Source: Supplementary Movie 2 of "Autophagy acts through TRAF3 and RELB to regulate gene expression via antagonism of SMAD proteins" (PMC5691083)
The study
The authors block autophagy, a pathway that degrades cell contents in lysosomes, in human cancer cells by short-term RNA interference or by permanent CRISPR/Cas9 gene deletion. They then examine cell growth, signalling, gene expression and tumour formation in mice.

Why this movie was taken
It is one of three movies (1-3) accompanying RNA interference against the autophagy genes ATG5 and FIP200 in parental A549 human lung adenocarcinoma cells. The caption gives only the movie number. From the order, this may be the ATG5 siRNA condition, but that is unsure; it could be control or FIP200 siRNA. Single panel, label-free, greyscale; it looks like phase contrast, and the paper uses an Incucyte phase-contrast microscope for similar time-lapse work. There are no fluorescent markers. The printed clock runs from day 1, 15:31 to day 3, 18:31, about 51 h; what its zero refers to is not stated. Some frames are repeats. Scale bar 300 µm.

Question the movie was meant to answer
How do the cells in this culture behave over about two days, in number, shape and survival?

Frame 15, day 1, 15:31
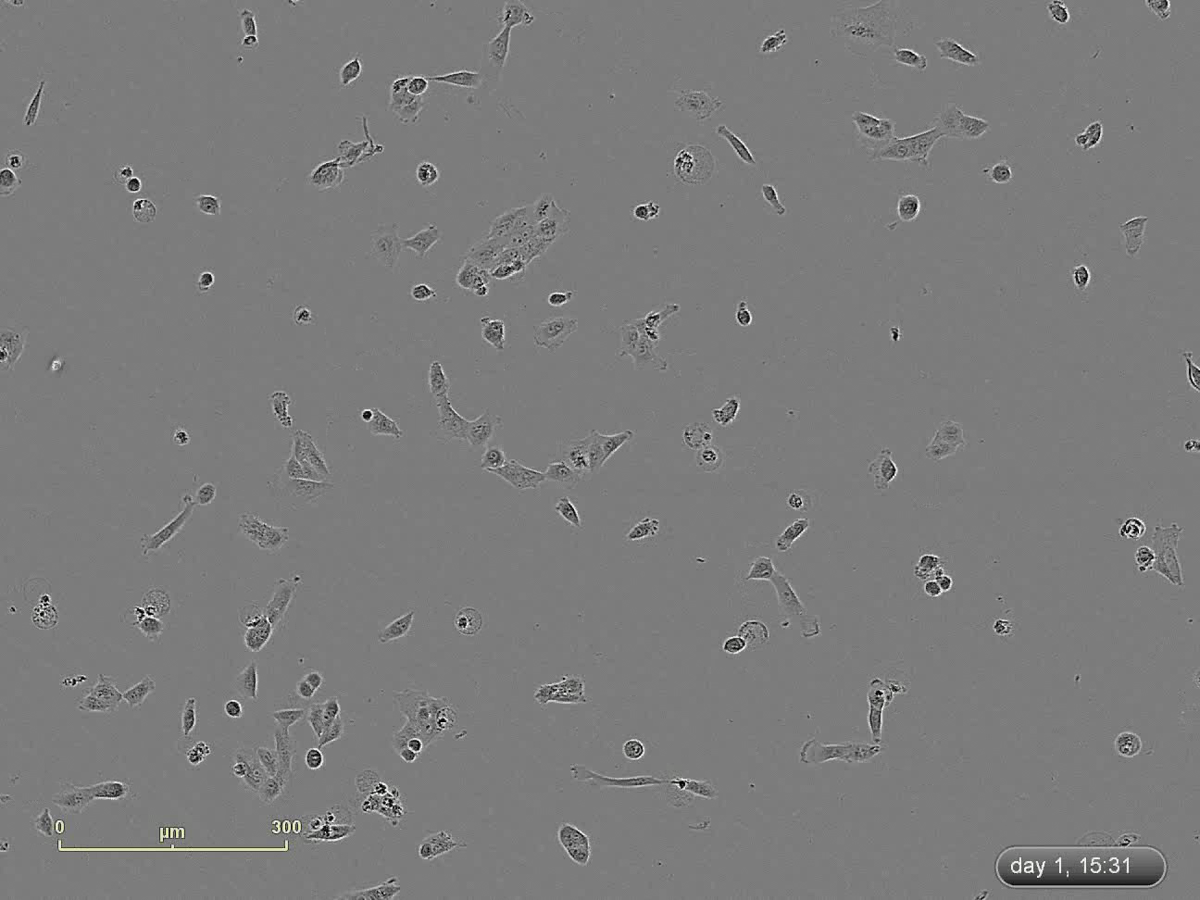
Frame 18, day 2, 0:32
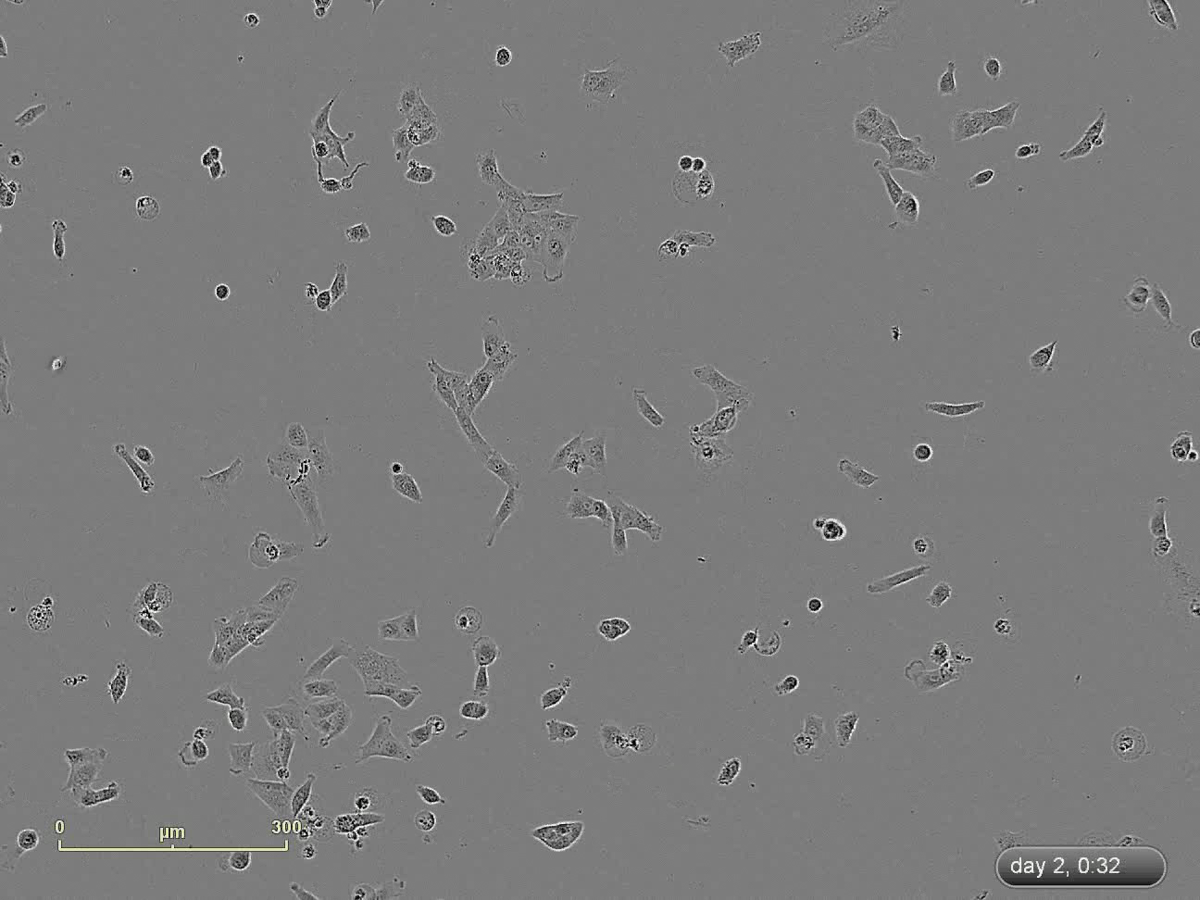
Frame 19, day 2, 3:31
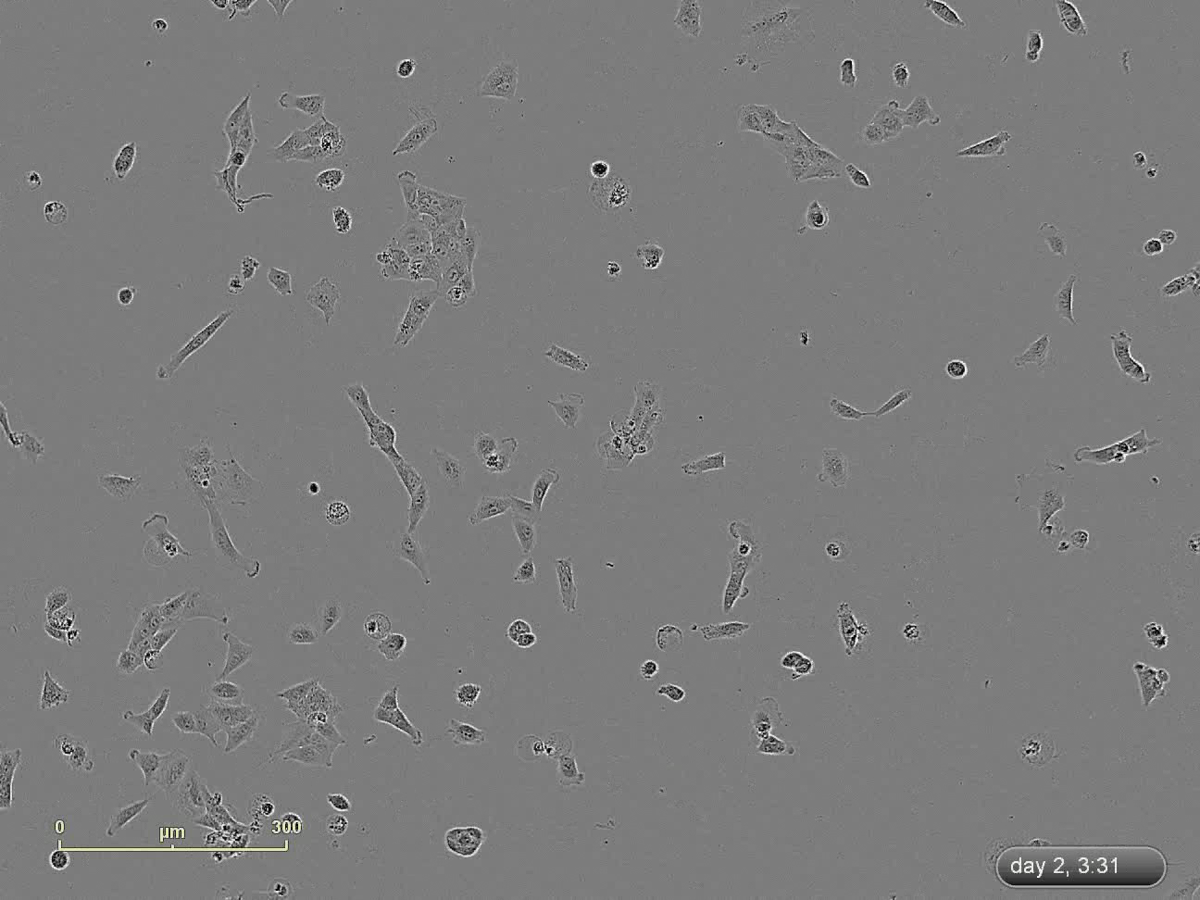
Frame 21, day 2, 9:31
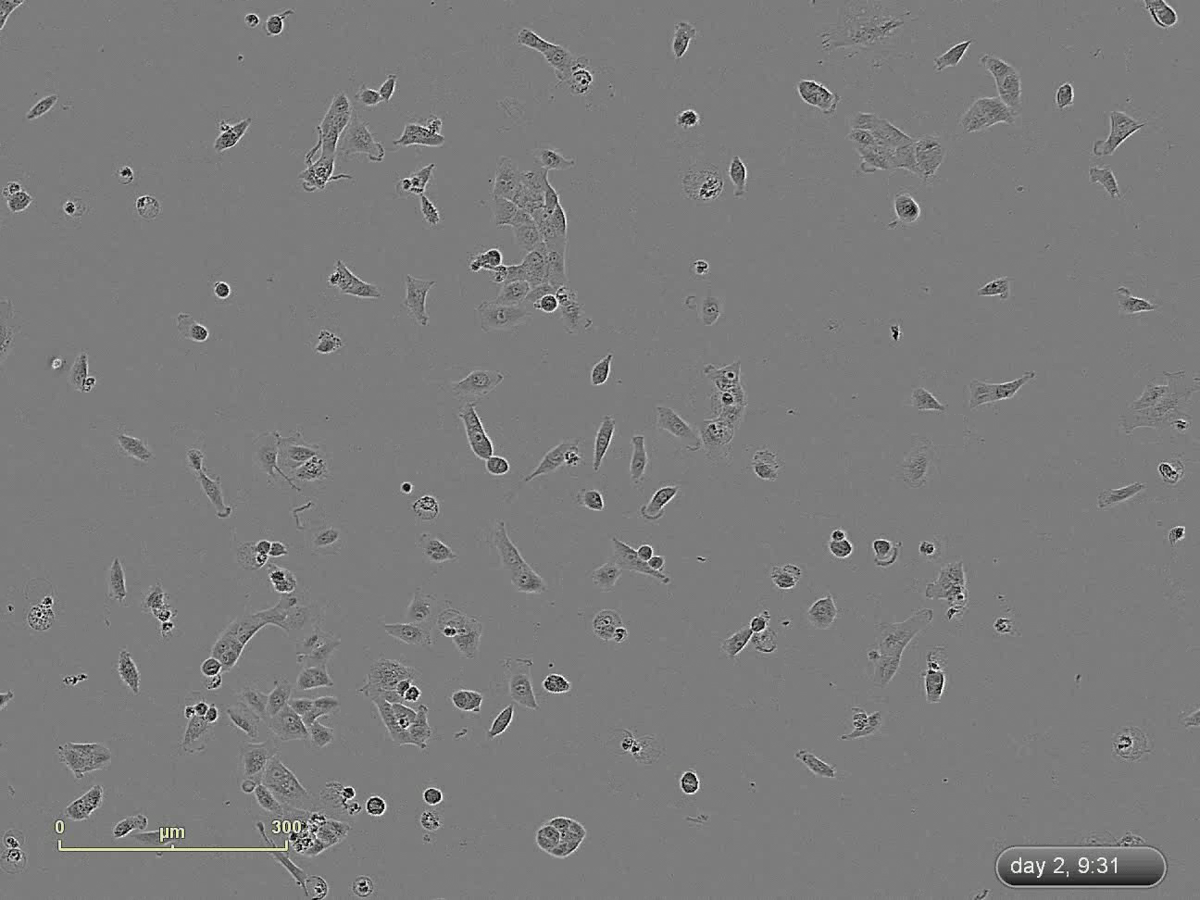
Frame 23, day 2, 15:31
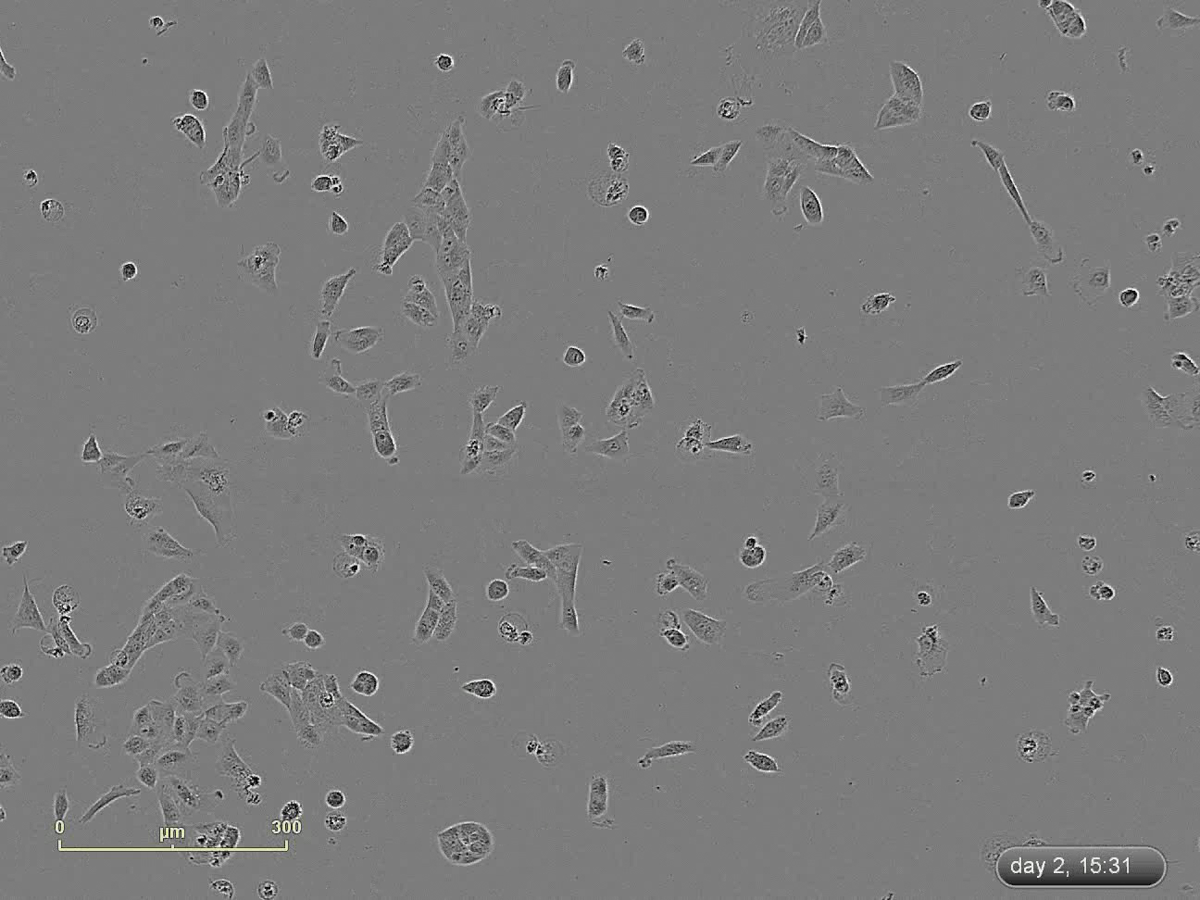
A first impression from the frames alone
One cell founds a compact colony that later polarises into a teardrop and puts out a long tail. Seen: a single oval cell at day 1, 15:31 becomes a tight, smooth-edged, roughly round multicellular disc by day 2, 3:31 to 12:31. It keeps its smooth edge while most other islands scatter. From about day 3, 0:32 it stops being round: it becomes pointed on one side, stays a teardrop, extends a long tail on that side at day 3, 15:31, and the tail is shorter with round cells nearby at day 3, 18:31. Inference: this is very probably a clone with strong junctions and high cortical tension (holoclone-like). The new point is the later symmetry breaking, as if one or a few cells became leaders and the rest kept their junctions. The tail could instead be a passing cell that attached. Loss of p62 turnover or signalling changes after an autophagy block could alter adhesion, but nothing here shows that.

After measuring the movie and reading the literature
Round cancer-cell island becomes a teardrop
In one movie, one isolated lung cancer cell (or tightly joined pair) grew into a smooth round island that became teardrop-shaped before any visible contact; its "long tail" was seen in one frame and included cells that were separate from the island three hours later.

One small island of A549 cells near the bottom of Movie 2 becomes a lasting teardrop; it is the only one of four compact islands I followed that does so. I asked where it came from, whether its change of shape is real, and what its tail is. The decisive tests, short-interval nuclear tracking, staining and a known control, could not be run, so mechanism and any effect of blocking autophagy are untested.

The same object is visible from the first frame, as one cell or a tight pair until about frame 12; by frame 15 it already has several internal bodies. Nothing is seen to join it, and objects of 250 px or more stay 54-105 µm away at frames 13-28. Its area is flat for about 30 h and then doubles in about 21-22 h, or 28-32 h if measured from earlier frames (my arithmetic). Growth by division is sufficient, but clonality is inferred.

The teardrop is real. Between frames 25 and 26 its farthest edge point goes from about 1.2 to 1.6 times the median radius, reaching 1.9 at frame 30 with a fixed direction; view jumps and the repeated last frame were handled. It is not a clean single event: the island was pointed at frames 17-18, had a weak bias to the same side at frames 19-22, and its rim is not unusually bright in the teardrop phase.

No contact is visible before frame 30, when a neighbour's thin lamella reaches the tip. Thin lamellae escape the mask, so earlier contact is not excluded, and the tip lies within about 31 degrees of the nearest object in 4 of 5 frames. Attraction and chance cannot be separated.

The tail is seen only at frame 31, when a flat cell and a spindle cell are joined to the tip; at frame 32 they are separate. It is better called a brief bridge, although the spindle may be an island cell leaving.

By eye, three of the four compact islands flatten soon after touching neighbours, but the teardrop does not, and brightness measurements support this clearly in only one. Contact as a cause is untested.

Movie 1 did not decode. Supplementary Fig. 1 and the text use the movies for slower growth without death, not island shape. Compact A549 holoclones and leader-driven elongation of small colonies in other lines are known. What remains is one example of known behaviour in A549.

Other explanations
1. Tip attracted to or guided by the right-hand neighbours (about 20%). For: tip within about 31 degrees of the nearest object in 4 of 5 frames; gap closes 77 to 31 µm. Against: one island; such an alignment arises by chance about 1 time in 6; neighbours also spread and move. Unseen thin lamellae mean earlier contact cannot be excluded.
2. Ordinary shape fluctuation of a small island (about 20%). For: pointed at frames 17-18 and other islands show transient points. Against: five frames with fixed direction and a growing ratio.
3. For the tail alone: outside cells attached to the tip (about 65%) versus island cells leaving (about 35%). For outside cells: the neighbour's lamella at the tip in frame 30 and separate cells at frame 32. Against: the spindle's origin could not be tracked. The mask cannot divide tail into island and outside cells.
4. Autophagy loss alters adhesion (under 10%, untested). For: CDH2 and SNAI2 rise in the paper. Against: no control; published direction is scattering, not compactness.
5. Drift, repeated frame or segmentation error for the teardrop (under 3%): jumps corrected, frame 33 excluded, shape visible by eye.

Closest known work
Nearest, opened at keyword passages: PMC7850623. Small (250 µm) MDCK colonies, and MCF 10A and Caco-2, spontaneously elongate; radially migrating leader cells form fingers. Same: a small epithelial colony loses its round shape without an imposed cue. Differs: stencilled confluent colonies over about 6 h. Left as new: one example in a small, naturally grown A549 island; no new mechanism.
PMC11493642 (opened at keyword passages): A549 contains round packed holoclones, meroclones and loose paraclones. Same cell line and compact form; no teardrop in passages read.
PMC3935944 (opened at keyword passages): DU145 holoclones are smooth-edged and tightly packed; different cell line.
PMC6517269 (opened at keyword passages): ATG5 knockdown promotes EMT in KRAS-mutant pancreas and colon lines; with RAS activation in HKe3 ER:HRAS V12 cells it gives scattering. Not A549 in passages read, and opposite to a compact island.
PMC6110746 (abstract only): followers determine where leader cells arise.

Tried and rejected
Single founder at frame 15: not supported. "Long tail" as a lasting island structure: not supported, one frame only. Rim-score census of compact islands: caught the teardrop at frames 20-29 but not 30-32 and the Movie 3 island only intermittently, so no frequency is reported. Rim brightness as a mark of this island: not upheld in the teardrop phase. Fixed-box brightness for contact-spreading: mixed. Nuclear counts: not attempted, nuclei cannot be resolved reliably in the island. Movie 1: could not be decoded.

